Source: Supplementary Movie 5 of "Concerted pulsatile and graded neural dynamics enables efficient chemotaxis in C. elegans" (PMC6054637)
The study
The authors use a microfluidic system with two computer-controlled syringe pumps and a mixing chamber to present C. elegans with smooth changes in the attractant odorant diacetyl, while imaging chemosensory neurons.

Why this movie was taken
To record one AWA neuron during a sigmoidal (hyperbolic tangent) rise in diacetyl, whose slope increases up to the midpoint and then decreases symmetrically. A young adult worm is restrained in the chip with its nose in the flow channel; levamisole was normally added to reduce movement. Top left: green channel, GCaMP3 driven by the gpa-6 promoter (brighter when calcium rises). Bottom left: red channel, rhodamine mixed with the diacetyl, reporting its concentration. Top right: fold-change fluorescence of the neuron (blue) and measured concentration (red, µM). Bottom right: measured concentration alone. The whole curves are drawn from the start; a vertical black line marks current time. Axis 0-25 min; imaging 1.4 frames/s per channel. No scale bar.

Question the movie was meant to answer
How does AWA activity vary over time as diacetyl concentration changes along a sigmoidal gradient?

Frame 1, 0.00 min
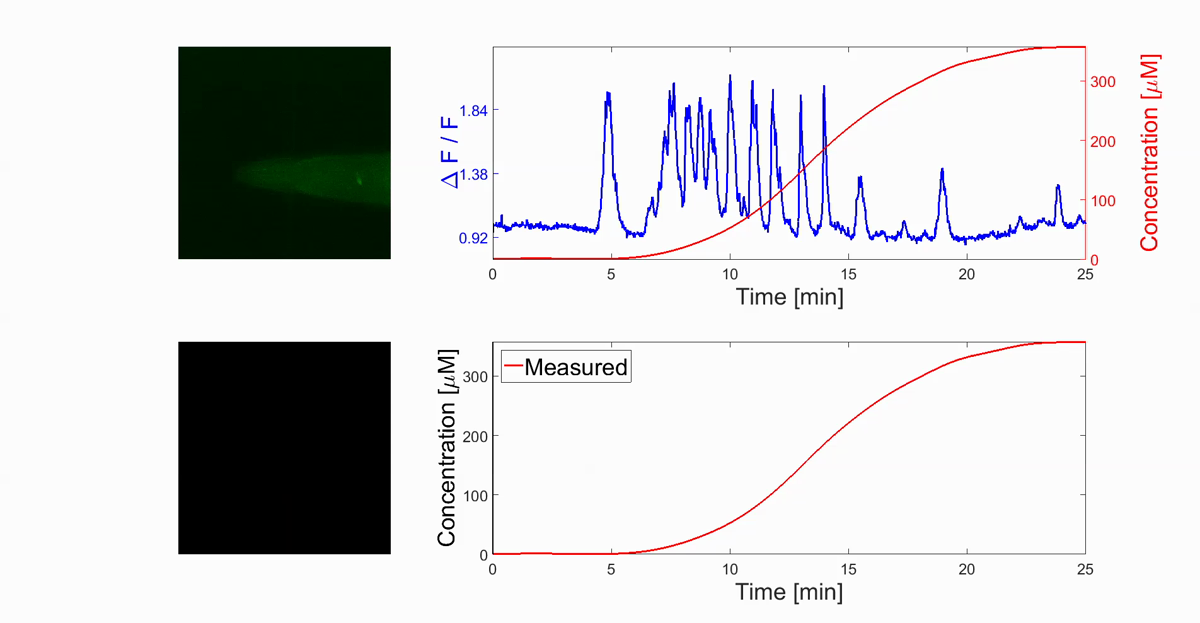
AWA is one of a left-right pair of olfactory neurons in the worm's head. Its dendrite runs forward to the nose, where branched cilia housed in the amphid sense odour. From other work, diacetyl binds the G-protein-coupled receptor ODR-10 on these cilia. Signalling then opens the TRPV channels OSM-9/OCR-2, and the depolarization recruits voltage-gated calcium channels, including EGL-19, which can produce all-or-none action potentials. GCaMP3 reports the resulting calcium, but slowly, so one pulse on the trace need not be one electrical spike. AWA activity promotes forward movement toward the source; here the worm is restrained, so its behaviour cannot alter the stimulus.

The experiment asks whether AWA calcium follows the amount of diacetyl, its rate of rise, or its rise relative to background. A sigmoid helps separate these, because its slope peaks midway while concentration keeps climbing.

At this moment AWA is at rest. The rhodamine channel is dark and measured diacetyl is near zero, so ODR-10 should have little ligand. The small, faint spot behind the tapering nose, probably the AWA cell body, stands only modestly above the head's diffuse glow, and the trace starts near 1, the unstimulated baseline against which later calcium rises can be judged.

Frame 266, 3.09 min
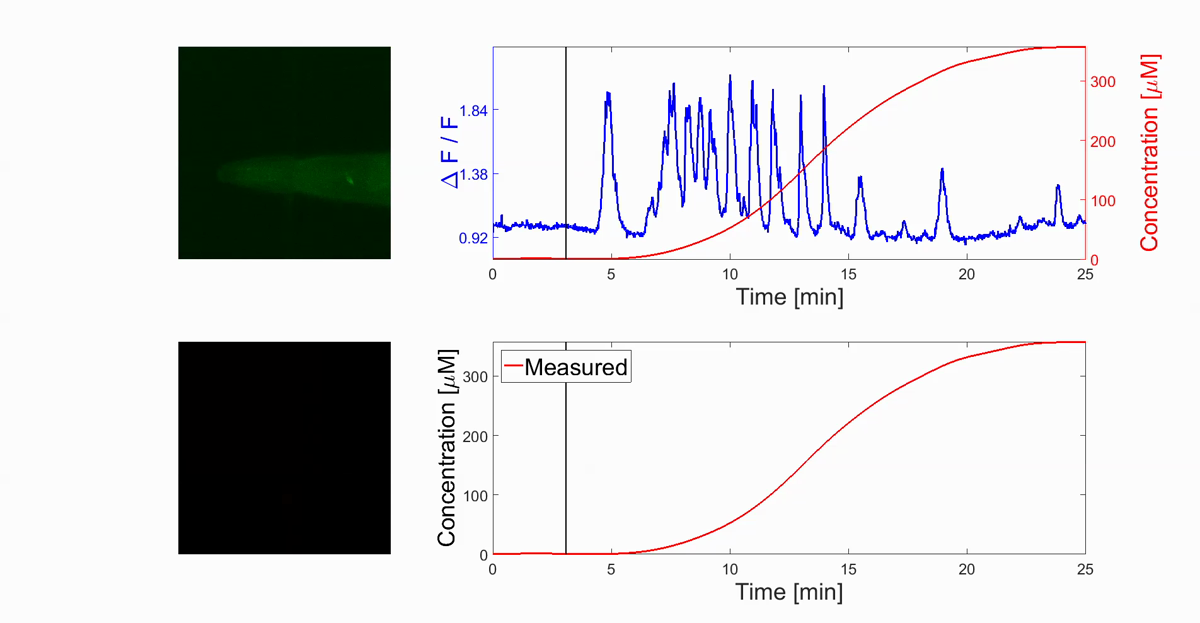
AWA stays quiet through these three minutes. Its GCaMP3 signal holds near 1 with only small flickers, and no calcium pulse appears while measured diacetyl remains close to zero. With little ligand on ODR-10, the cilia probably pass too little current through the TRPV channels to bring the membrane to the threshold of the voltage-gated calcium channels. GCaMP3 could still miss small or very brief voltage changes, so the silence applies to calcium in the cell body, not strictly to voltage.

This stretch serves as the neuron's own control: here AWA shows no spontaneous calcium pulsing, and blue excitation light alone does not set it off. The head slides slightly forward, probably from residual muscle activity or slippage in the chip, yet the trace stays flat, so movement of this size does not produce a false calcium signal.

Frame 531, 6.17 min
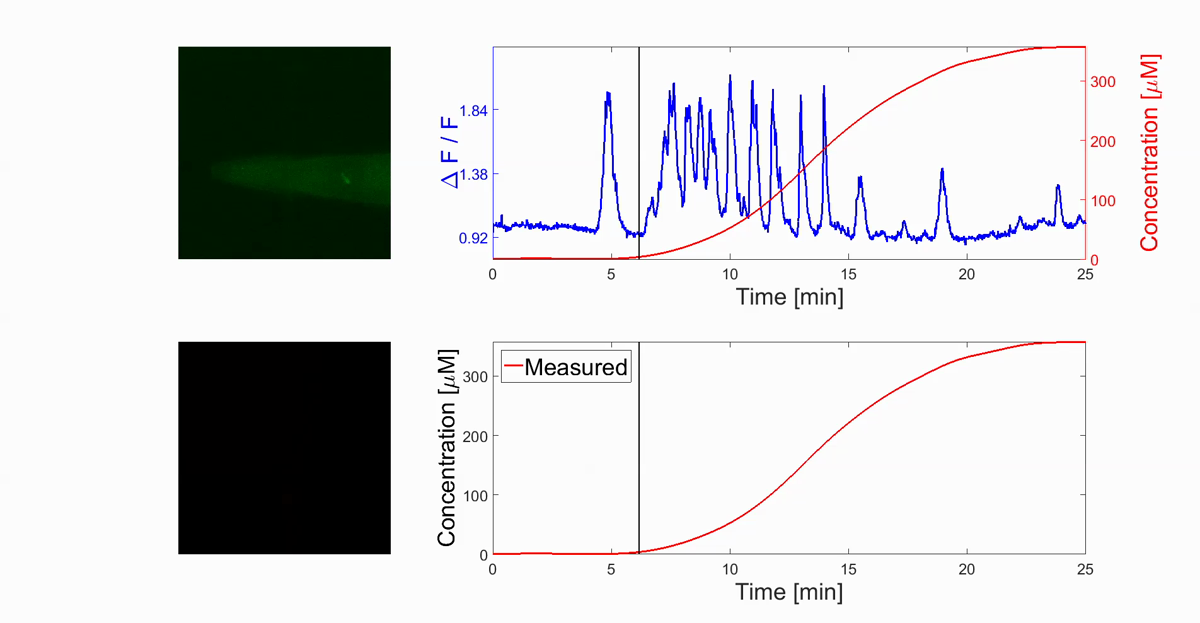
AWA fires its first large calcium pulse while diacetyl is still barely measurable. GCaMP3 climbs from baseline at about 4.4 min to nearly 2 just before 5 min, and it is back at baseline by about 5.6 min. The cell-body spot and a thin process running forward to the nose, most likely AWA's dendrite, brighten and dim together, so calcium rises along the cell and not only in the soma. The near-doubling suggests regenerative calcium entry through voltage-gated channels rather than a graded copy of the odour.

The likely trigger is trace diacetyl below what rhodamine resolves on this scale: in other work AWA responds to 11.5 nM (PMC6894930), and against almost no background a trace is a large relative change. A spontaneous pulse or small flow disturbance is also possible; one event cannot decide.

The pulse ends although diacetyl is not falling, and AWA then stays quiet to 6.17 min while measured diacetyl climbs from about 1 to 3 µM, its fastest fractional rise so far. Its calcium therefore follows neither concentration nor fractional rise moment by moment; it may be refractory after the pulse. Channel inactivation, potassium currents and calcium pumps probably end the pulse. The slight undershoot could be lowered calcium, bleaching or a small focus shift.

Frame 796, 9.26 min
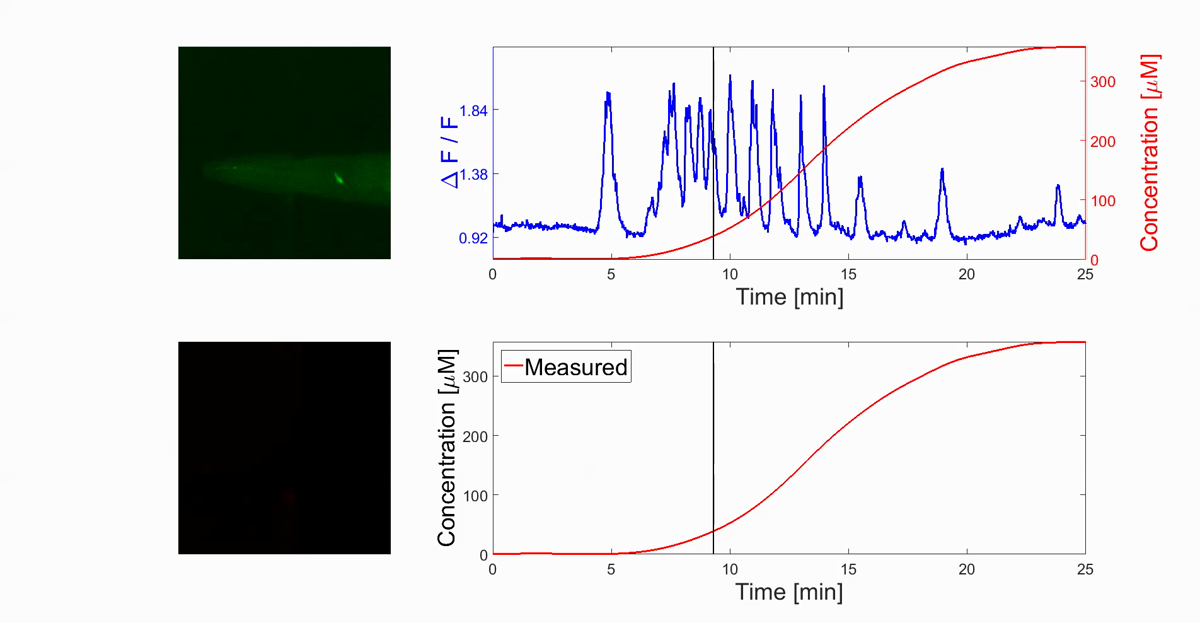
AWA has switched from isolated firing to a train of calcium pulses as diacetyl begins its sustained rise, from a few µM to about 40 µM. GCaMP3 first makes a small hump near 6.7 min, then climbs in steps to about 2 by 7.6 min. Three more large pulses follow roughly half a minute apart, and the cell body is still bright just after the last peak.

The hump and stepped climb probably reflect growing receptor current that drives the membrane toward threshold. Once the train starts, peaks stay near 1.85-2 although concentration and its slope keep increasing, and the earlier isolated pulse was just as tall. That favours regenerative calcium entry, though GCaMP3 saturation could also flatten peaks. Troughs stay above baseline, probably because calcium clearance or GCaMP3 decay is incomplete before the next pulse.

The repeated falls during a steady rise suggest a cycle of inactivation and recovery inside AWA. Absolute slope is increasing while fractional rise is probably slowing, so this interval cannot yet say which one AWA follows.

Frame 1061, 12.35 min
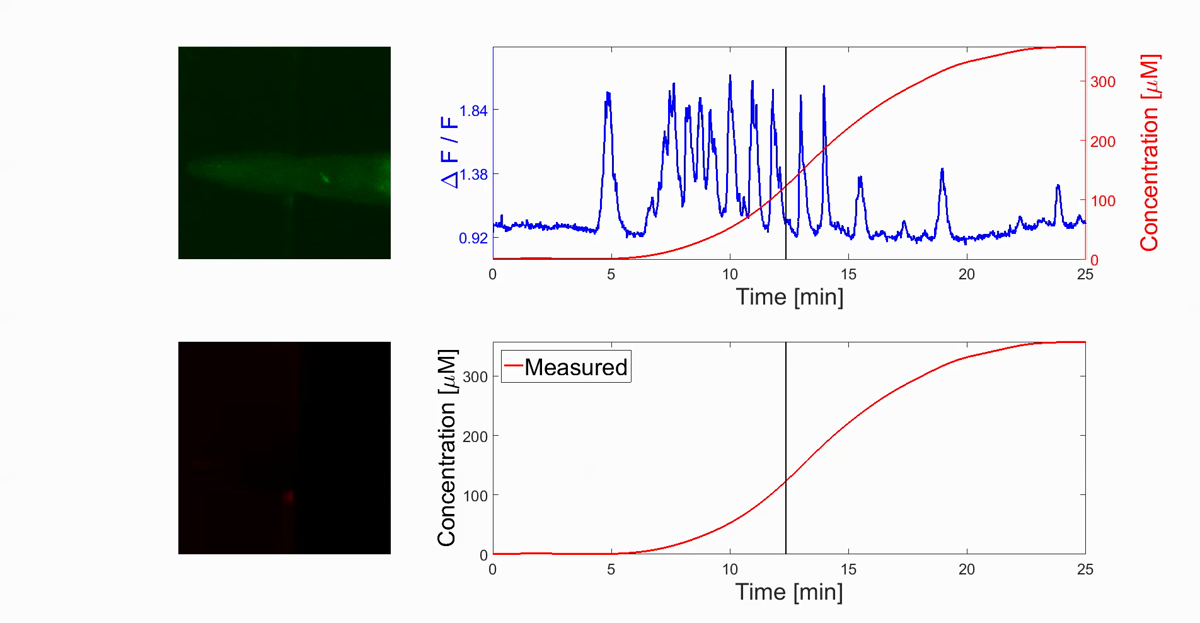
AWA keeps firing full-sized calcium pulses but now fires them less often, even as diacetyl climbs faster. Three large GCaMP3 peaks near 10.0, 10.9 and 11.8 min reach about 2, roughly a minute apart instead of half a minute. One small bump near 10.6 min may be a depolarization that failed to trigger full calcium entry. By 12.35 min the cell body has dimmed and the trace is back near baseline.

Diacetyl triples to about 120 µM, and rhodamine is now faintly visible in the channel around the nose. The absolute slope roughly doubles while the fractional rise falls by about a third, so the slower pulsing argues against a simple readout of concentration or slope. It fits relative sensing, but receptor desensitization or accumulated channel inactivation could also slow the cycle. In the longer gaps calcium falls closer to rest, supporting incomplete clearance as the cause of the earlier raised troughs.

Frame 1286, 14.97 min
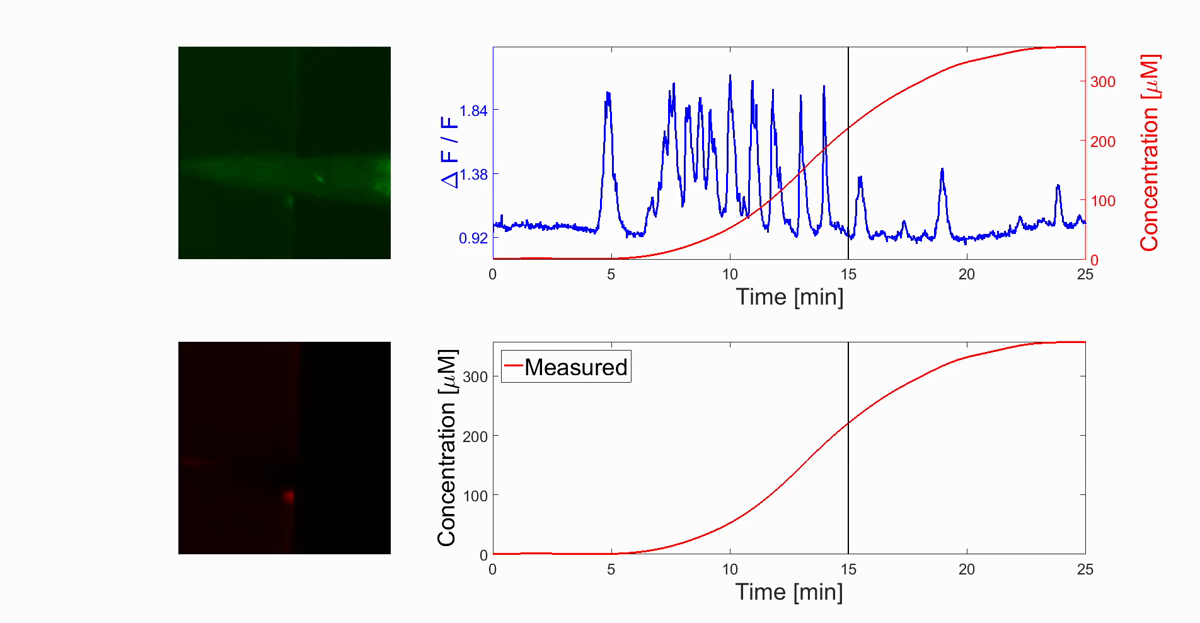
AWA gives only two full-sized calcium pulses while the diacetyl gradient is at its steepest. GCaMP3 peaks near 13.0 and 14.0 min, again at about 2, then falls back near or slightly below the original baseline with only small ripples, and the cell body is dim by 14.97 min. The roughly one-minute spacing persists, so the pulsing is no faster than before.

Diacetyl rises from about 120 to 220 µM, passing its steepest point around 13-13.5 min. A readout of absolute slope should have driven the fastest firing here, yet the quickest train came on the shallow early rise. The fractional rise meanwhile drops by about half, which favours relative sensing, though slow ODR-10 desensitization or receptor saturation would also weaken the drive.

The pulses are narrower than in the early train, probably because each calcium entry is briefer, while their preserved height suggests the regenerative channels remain available whenever threshold is reached.

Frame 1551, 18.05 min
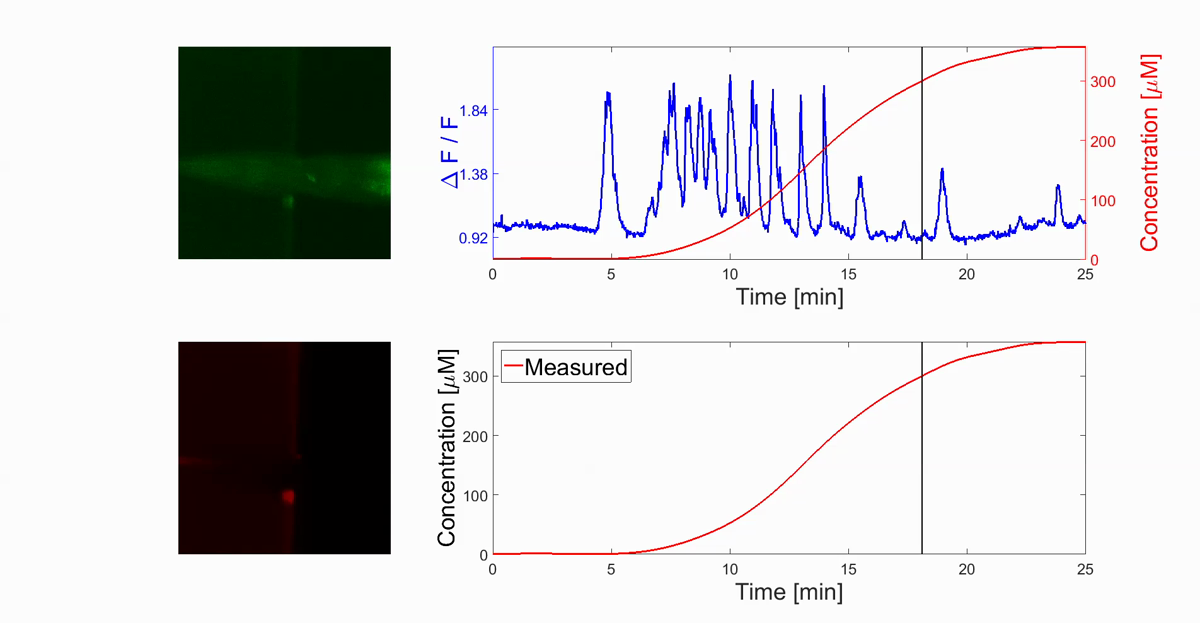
AWA is falling nearly silent while diacetyl is still rising, from about 220 to 300 µM. The cell body brightens for one reduced GCaMP3 pulse near 15.5 min, to about 1.35, then gives only a small bump near 17.3 min and sits dim at about 0.9 by 18.05 min.

The sigmoid now offers a useful match: between 10 and 11 min diacetyl rose about as fast in µM per minute, yet AWA fired two full-sized pulses. Two things differ. Background is roughly fourfold higher, so fractional rise is only about 10% per minute, and the slope is now shrinking where it was growing before. AWA may therefore sense relative rise, or compare the slope with that of the recent past. ODR-10 saturation alone is an unlikely explanation: in another worm of this study, on a steady ramp of about 25 µM per minute, AWA still fired full-sized pulses from 300 to 470 µM, at fractional rises below 10% per minute. Worms may differ, though.

The smaller pulse shows that calcium peaks are not strictly all-or-none, qualifying my earlier view that channels remain fully available. Weaker drive probably triggers fewer electrical spikes per pulse, or some calcium channels stay inactivated. The baseline sag of nearly 10% is too small to explain the lost height, and the surrounding head dims in proportion, which points to bleaching or focus rather than lower calcium.

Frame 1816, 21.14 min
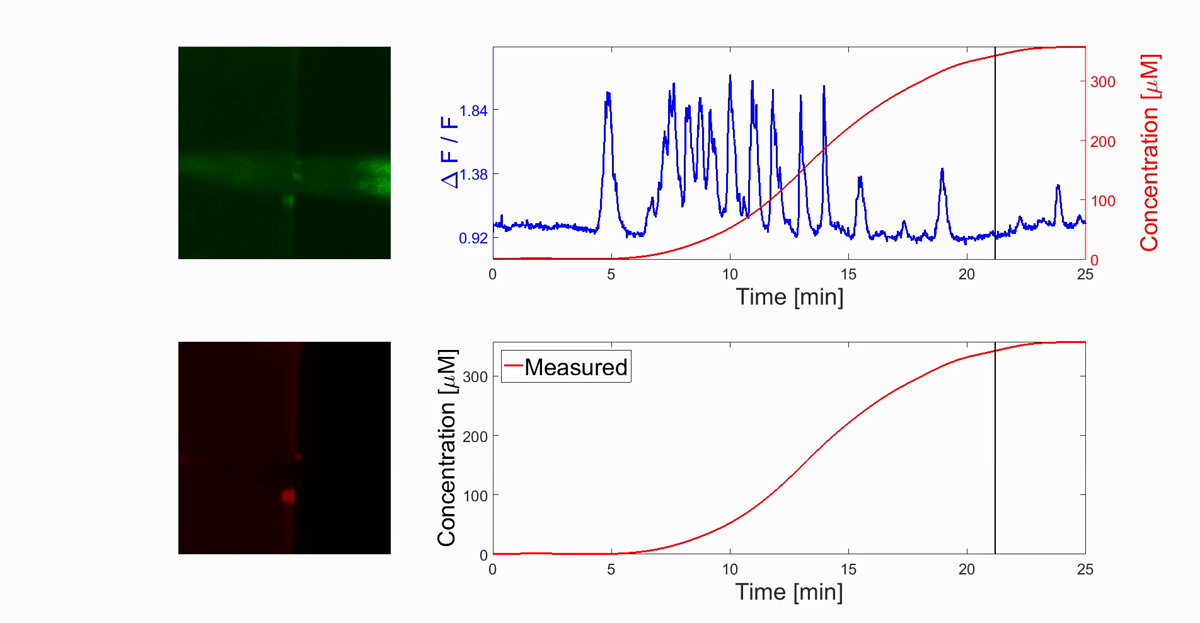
AWA gives one more isolated calcium pulse and then goes quiet as the diacetyl rise flattens, from about 300 to 340 µM. GCaMP3 starts up near 18.6 min, peaks at about 1.4 near 19.0 min and returns to roughly 0.9 by 19.4 min. The cell stays near that level through 21.14 min, with no further pulse.

During the early train, near 8 min, diacetyl rose at a broadly similar absolute rate, yet pulses came every half minute. Background is now more than tenfold higher, fractional rise is only about 3-5% per minute, and the slope is shrinking instead of growing. The sparse firing again argues against a readout of absolute slope, and fits either relative sensing or adaptation to the steeper slope AWA has just experienced.

This pulse is slightly taller than the one at 15.5 min despite a smaller fractional rise, so weaker drive alone does not set pulse height, as I had suggested. Over three minutes without a large pulse may have let calcium channels recover from inactivation. Chance depolarization could have triggered it.

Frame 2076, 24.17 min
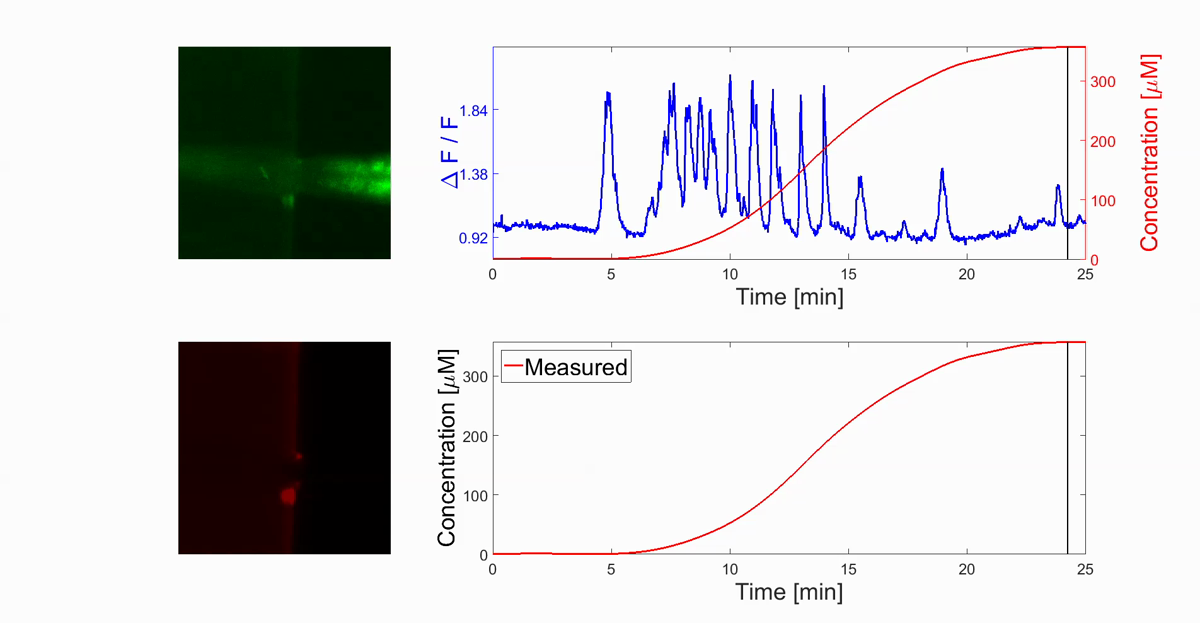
AWA is almost silent at the highest diacetyl level, which most clearly rules out a readout of concentration alone. As diacetyl levels off from about 340 to 356 µM, GCaMP3 drifts from roughly 0.92 to 1.0, shows a slight bump near 22.2 min, then makes one brief pulse to about 1.3 near 23.85 min.

The pulse belongs to AWA: the cell body itself brightens by about a quarter and dims again within some 20 seconds, while the tissue beside it hardly changes. It comes when both absolute slope and fractional rise are close to zero, so rising odour is unlikely to be its direct cause. Residual receptor current from steady diacetyl, acting on a rested membrane, may occasionally reach threshold. In another worm of this study AWA likewise gave a small pulse on a nearly flat stretch near 70 µM.

The head keeps sliding forward and carries the cell body past the channel wall into the flow channel. The much brighter tissue following behind it is probably autofluorescent gut, which shares GFP's emission range (PMC11708769). The tissue around AWA brightens a little over the same minutes, so stray light or a change in focus or position may account for part of the baseline rise. The sparse firing fits adaptation to the earlier slope or relative sensing.

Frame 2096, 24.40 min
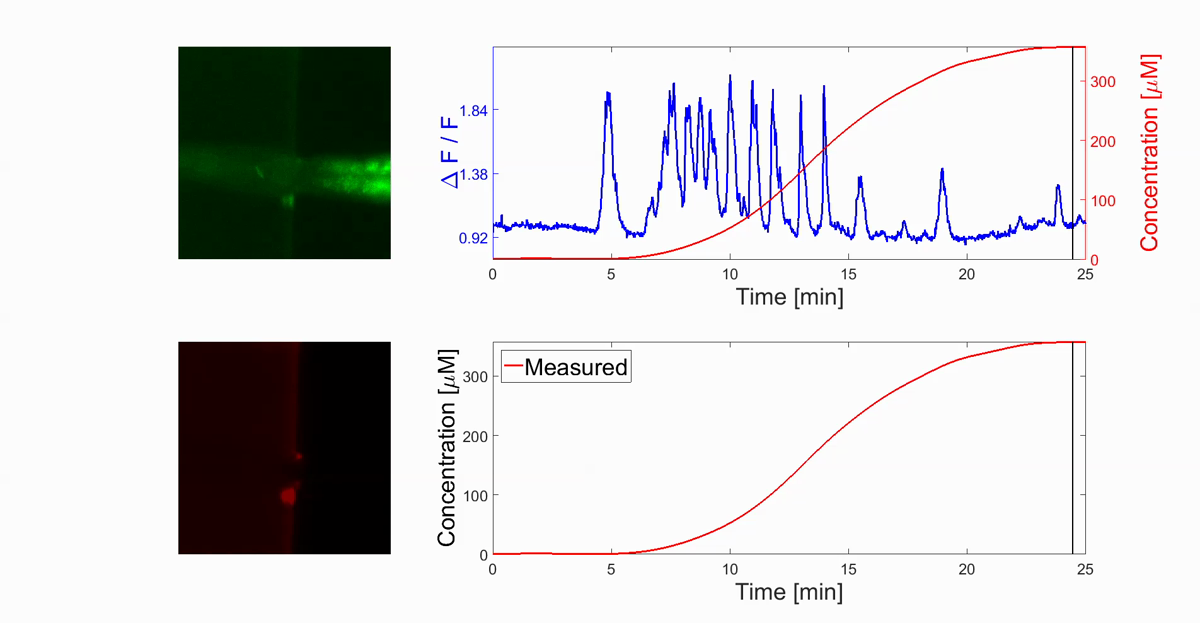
AWA stays quiet over these 14 seconds, bathed in the highest diacetyl of the experiment. GCaMP3 holds near 1.0 with only small flicker, the cell body stays dim while the head slides a little farther forward, and measured diacetyl is flat at about 356 µM. Without a rising stimulus, the neuron rests close to its odour-free baseline despite abundant ligand. In principle this fits a system that has adapted to its background, probably through desensitization of ODR-10 signalling or lasting inactivation of calcium channels. So short a silence adds little, though, because pulses were already minutes apart, and a plateau cannot separate relative sensing from absolute-slope sensing: both predict quiet here. The stronger evidence against absolute-slope sensing remains the earlier comparison of similar slopes before and after the steepest point.

